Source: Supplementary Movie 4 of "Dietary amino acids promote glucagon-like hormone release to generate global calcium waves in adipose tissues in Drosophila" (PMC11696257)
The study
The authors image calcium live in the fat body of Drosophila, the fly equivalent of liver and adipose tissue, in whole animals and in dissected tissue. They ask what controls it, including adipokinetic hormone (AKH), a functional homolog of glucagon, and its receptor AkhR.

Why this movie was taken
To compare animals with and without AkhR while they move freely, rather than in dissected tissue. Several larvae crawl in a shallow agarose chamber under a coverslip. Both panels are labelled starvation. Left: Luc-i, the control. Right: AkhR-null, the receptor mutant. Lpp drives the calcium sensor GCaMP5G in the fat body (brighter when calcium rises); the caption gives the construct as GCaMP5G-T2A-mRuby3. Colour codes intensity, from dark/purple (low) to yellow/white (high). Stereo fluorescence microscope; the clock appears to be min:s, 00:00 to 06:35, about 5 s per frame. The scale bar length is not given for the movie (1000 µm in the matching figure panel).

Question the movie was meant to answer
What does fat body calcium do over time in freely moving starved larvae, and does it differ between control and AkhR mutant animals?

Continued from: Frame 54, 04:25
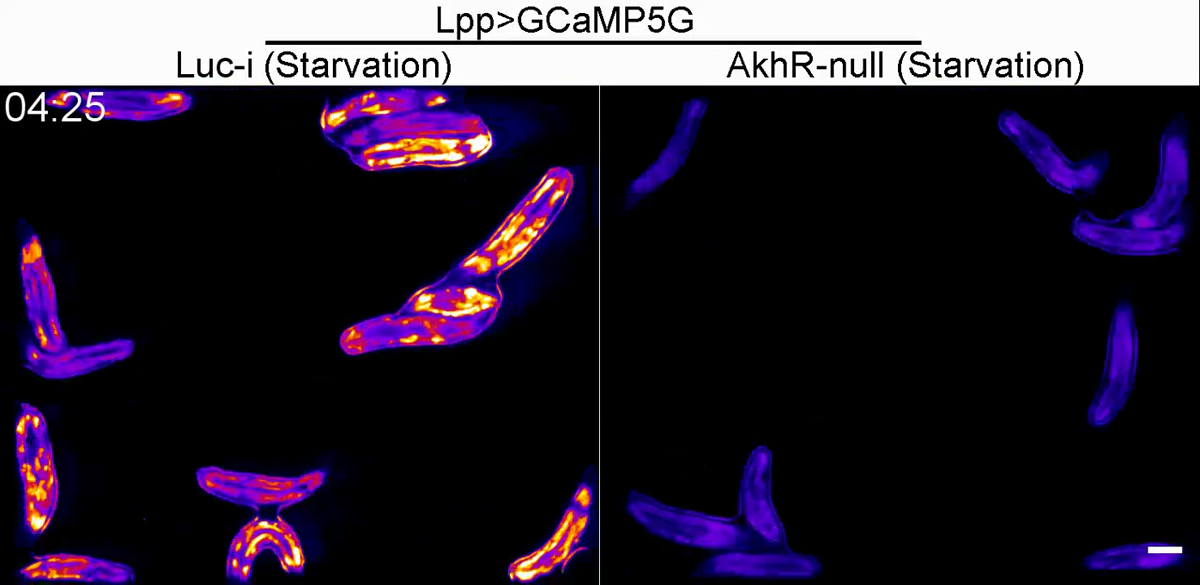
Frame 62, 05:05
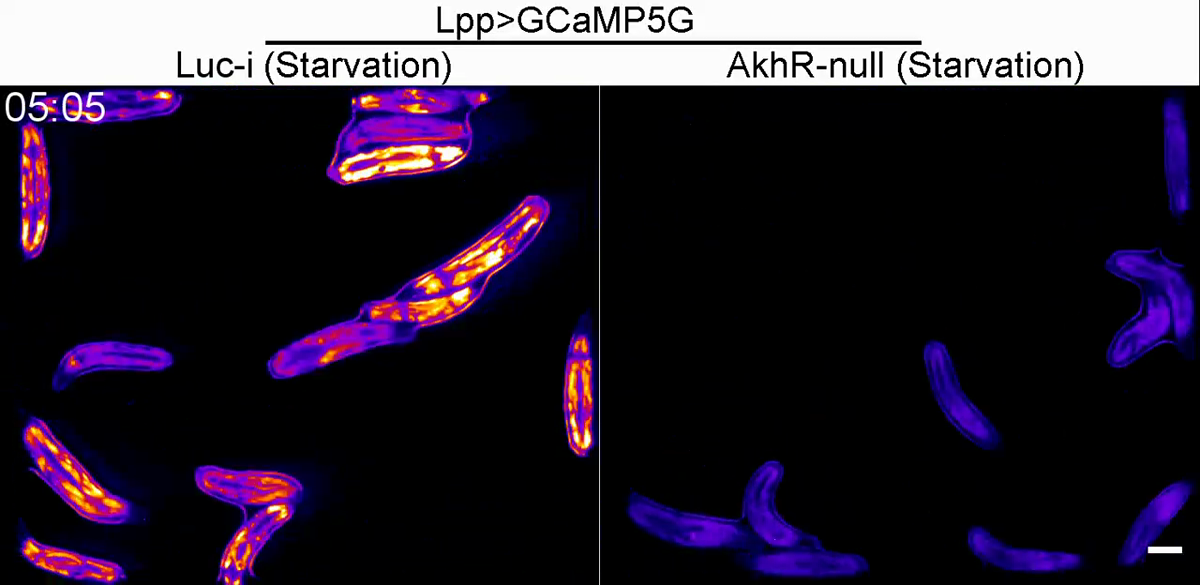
A slow calcium front completes its passage along the fat body of one control. In the larva beneath the lower-left animal, the far end becomes active by about 05:00, so activity has crossed the visible body in roughly a minute since 03:55, with the end that began it only slightly dimmer. The animal shifts little, and order and pace match the sweep seen along an immobilised larva from the same study. Coupling between neighbouring cells would explain it, and so would a graded delay in the response to shared AKH.

The left-edge larva is active near both ends at 04:25; its trailing end becomes near-maximal by 05:00 and signal fills in toward the middle, though it crawls meanwhile and may roll. The lowest larva of the top group intensifies, its near-saturated area growing by about half. Its quiet neighbour near the left edge shows only a small focus near one end. The larva sliding out of the upper right cluster loses most of its scattered patches and keeps a modest mid-body spot, so regions still differ in phase.

The AkhR-null larvae stay dim. Their latest weak focus is gone by 04:40, once the animals rearrange, which favours overlap or viewing angle over a receptor-independent rise.

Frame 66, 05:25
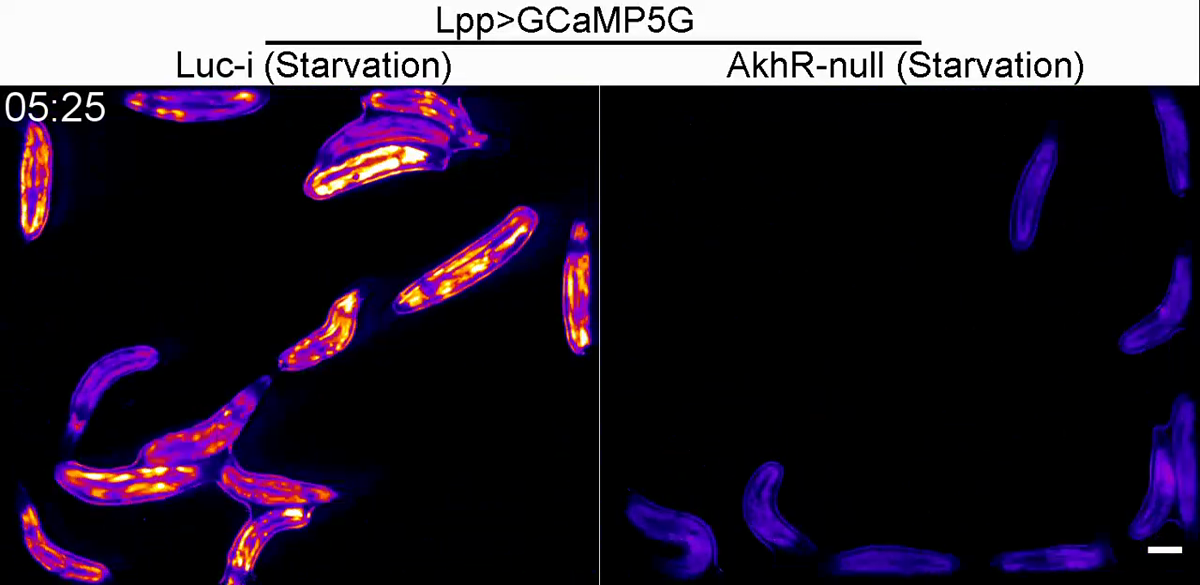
Starved controls hold their fat body calcium at a broad plateau through substantial movement, the group as a whole now changing little. The bright larva below the quiet one, already patchy along its length before, turns and bends sharply yet keeps strong patches along both flanks for the full 20 s, so its activity is a sustained state rather than a brief spike. The left-edge larva, now above the quiet one, keeps near-maximal signal at its trailing end. The larva leaving the upper right cluster had only a modest mid-body spot. More patches show along it by 05:20, and they cover much of its body when it reaches the lower group at 05:25. Separate clusters of cells may be releasing stored calcium again, but it crawls and contracts throughout, so its earlier loss of patches may have been partly a matter of view. The quiet larva keeps only its small focus behind one narrow end.

The AkhR-null larvae stay dim, even as one reverses course and crawls away. One animal at the lower right is faintly brighter in its mid-body, and was so while it lay apart from others, so overlap does not explain it.

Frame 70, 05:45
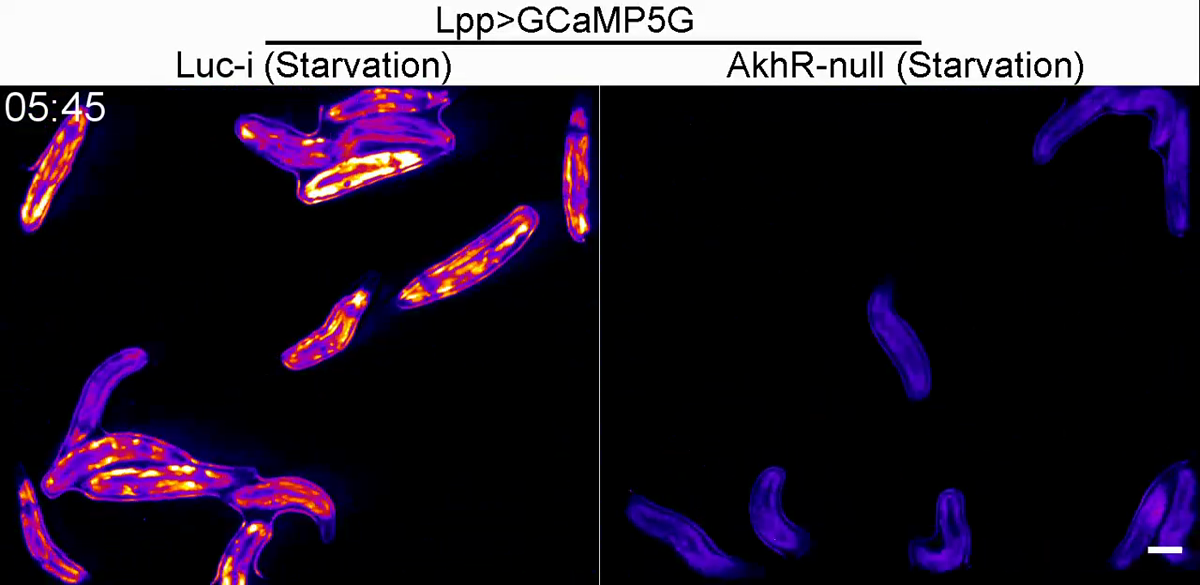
Fat body calcium in most starved controls holds a regional plateau, with the group's total easing only slightly. The larva near the upper left folds at 05:35 and straightens again by 05:45; its trailing end was near-maximal before the fold and stays so after it, while its middle brightens a little. The end is therefore a lasting active region, and the slight infill may be recruitment or a roll. The bright larva between the two groups looks fuller when shortened at 05:40 and patchier when extended again, so body contraction probably packs the lobes together and mimics a calcium swing.

The larva that joined the lower group keeps its scattered patches for 20 s alongside a neighbour, supporting real, lasting activity. The quiet larva touching them stays dim, and a newcomer carries patches near both ends into the top group. No front is traceable.

AkhR-null larvae stay dim throughout, including one that crawls away from another and fully extends, so its low signal is not a matter of folded or hidden lobes.

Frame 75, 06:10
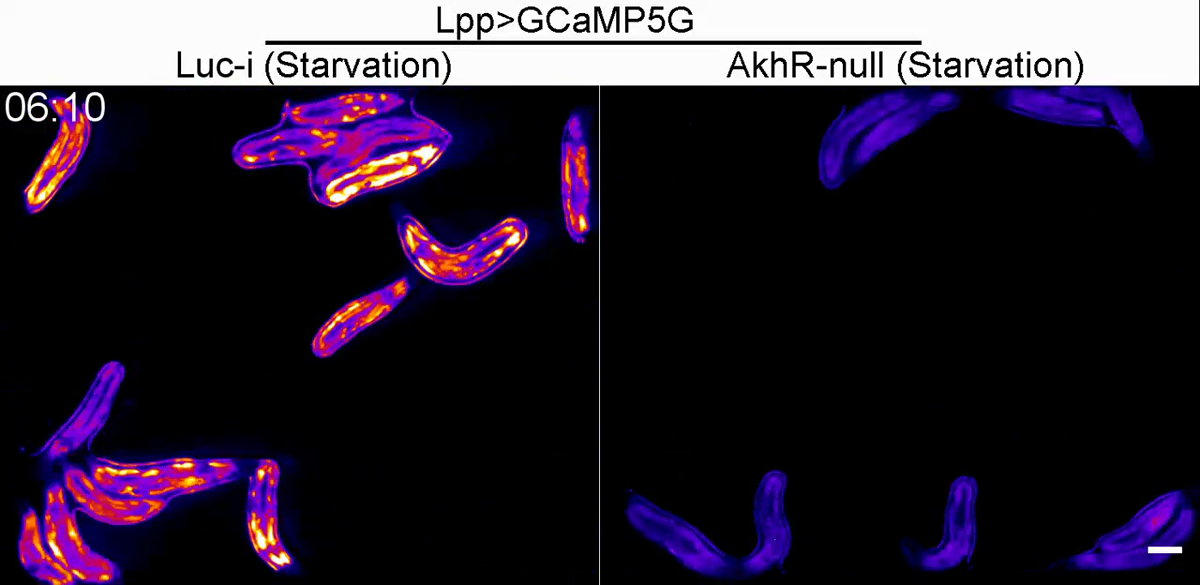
Starved controls keep their fat body calcium regions active, with little net recruitment over these 25 s. The lowest larva of the top group holds a near-maximal band along its flank while its touching neighbours stay lower. The larva beneath it folds from straight into a deep U yet keeps patches along its whole length, so sharp bending neither triggers nor abolishes the activity. The upper-left larva stays brightest at the same end, another lasting region. One region may be recovering: the larva between the groups loses the strong focus at its inner end around 06:00 while patches elsewhere persist, although it starts moving as this happens. The quiet larva remains dim, and no front is traceable.

One AkhR-null larva crawls rapidly to the upper edge and meets others without any rise. In the lower right pair, a weak mid-body patch, faintly present earlier, strengthens slowly to 06:10. It keeps its place inside one animal beside its partner, so a slow receptor-independent rise is more likely than overlap, though a fluorescent internal structure turning into view could look the same; it stays confined and far below control levels.

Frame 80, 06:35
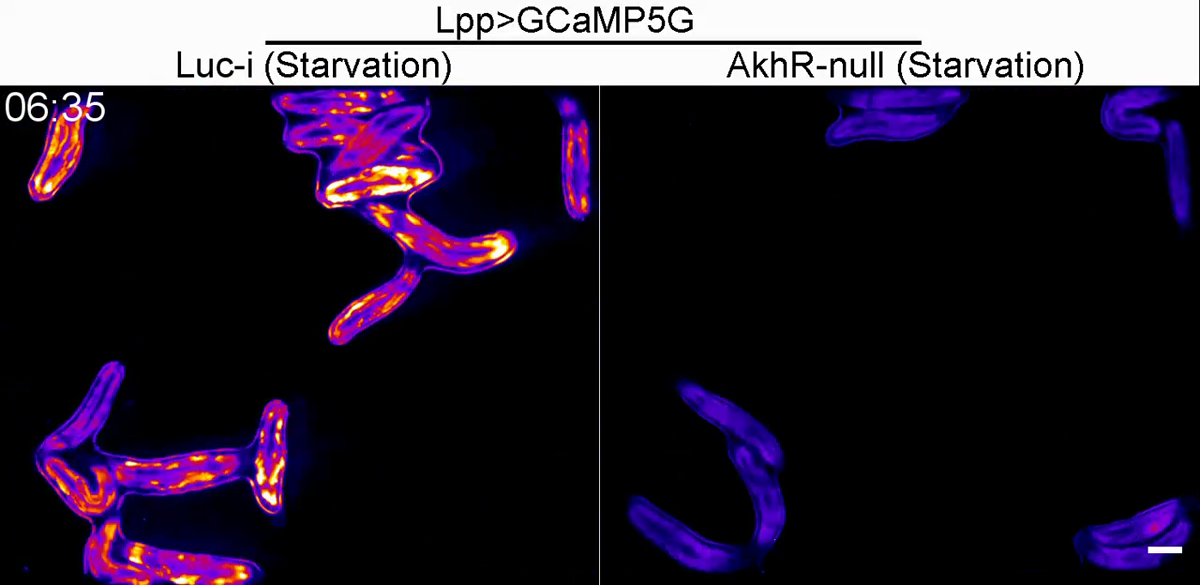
Fat body calcium in the starved controls ends regional and still well above the mutants, but below its starting level. About 15% of control tissue is in the upper half of the display scale, against 24% at 00:00 and 21% near 05:00, so the second rise is now slowly declining. The larva that had folded into a U unfolds and pushes toward the top group, keeping patches along its length while its outer end becomes near-maximal by 06:35. This may be a local rise, though shortening of that end could also concentrate the lobes. The lowest larva of the top group keeps most of its bright band. The quiet larva, which was active at the start, has now stayed dim for about five minutes beside active neighbours.

One AkhR-null larva curls, straightens and crawls over another within 20 s without any rise. The weak patch in the lower right pair persists while both barely move, so it is not a brief transient.

Over 6.5 minutes, the movie supports AkhR being needed for strong, heterogeneous fat body calcium activity during starvation, probably through AKH-driven store release and entry. Control activity falls, recovers and falls again over several minutes, and in one resting animal it crosses the body as a slow front. Unequal sensor expression remains unchecked here.

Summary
The larval fat body stores fat and glycogen, and circulating AKH signals it to release reserves during starvation. Known work places AkhR on fat body cells, where it raises cAMP and calcium, through store release and store-operated entry. Lpp-driven GCaMP5G reports that calcium here.

Starved controls begin with high but patchy calcium (00:00), then decline together in most groups. The share of tissue in the upper half of the display scale falls from about 24% to 9% (01:40 to 02:40), recovers to about 21% near 05:00 and eases to 15% by 06:35. Within this shared trend, phases differ: one animal's activity spreads from one end along its body (00:30 to 01:15) while others dim, and some regions hold plateaus. One nearly stationary larva switches on at one end at 03:55 and activity reaches its other end by about 05:00. Rolling and bending probably cause some apparent changes.

AkhR-null larvae crawl, bend and touch but stay dim, apart from rare confined foci (about 00:35 to 02:20, briefly at 04:15, and one strengthening slowly to the end). AKH input therefore probably permits the activity, while local store release, clearance and cell coupling may shape its timing.

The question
Largely answered. The difference between genotypes is clear: starved controls keep regionally shifting fat body calcium for 6.5 minutes, whereas AkhR-null larvae stay near baseline, even at 02:00 when controls are at their lowest. Freely crawling mutants stay dim in many postures, so immobility or hidden lobes are unlikely explanations.

Over time, control calcium falls, recovers over two to three minutes and begins to fall again. An immobilised larva in the same study shows whole-body rises every 4 to 5 min that sweep from head to tail in about a minute, so the pace here is compatible with such waves in moving animals. Only one front is traceable with confidence, because 5 s sampling and moving bodies hide others, and some animals hold plateaus. Bleaching does not explain a decline that recovers, but drift in the control recording is not excluded. The mRuby3 reference is not shown, so unequal sensor expression remains possible. No fed animals appear, so dependence on starvation is untested.

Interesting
1. Activity can cross a freely lying larva's fat body as a slow front, one visible body length in about a minute (03:55 to 05:00). Fairly confident, as the animal barely moved. Coupling between cells or delayed responses to AKH could drive it. Test: restrain starved larvae, ratio GCaMP to mRuby3, and compare with gap junction knockdown.

2. Most controls fall and recover on a loosely shared schedule although each has its own hemolymph. Confident of the trend, not its cause: mounting, the start of illumination or a common hormone rhythm could align them. Test: vary the delay between mounting and imaging, and see whether the low point moves.

3. One control was active at 00:00, lost its signal by 01:35 and stayed quiet for five minutes beside active siblings, apart from a small late focus. Its sensor clearly works, so it may differ in AKH release or responsiveness. Test: follow identified larvae for longer, then add AKH.

4. Rare AkhR-null foci could be receptor-independent rises in a few cells. One rose and faded over nearly two minutes; a fluorescent structure or damage remains possible. Dissected mutant tissue in the same study also has bright spots that do not change. Test: image isolated mutants at high magnification with mRuby3, include sensor-free mutants, and block store release.

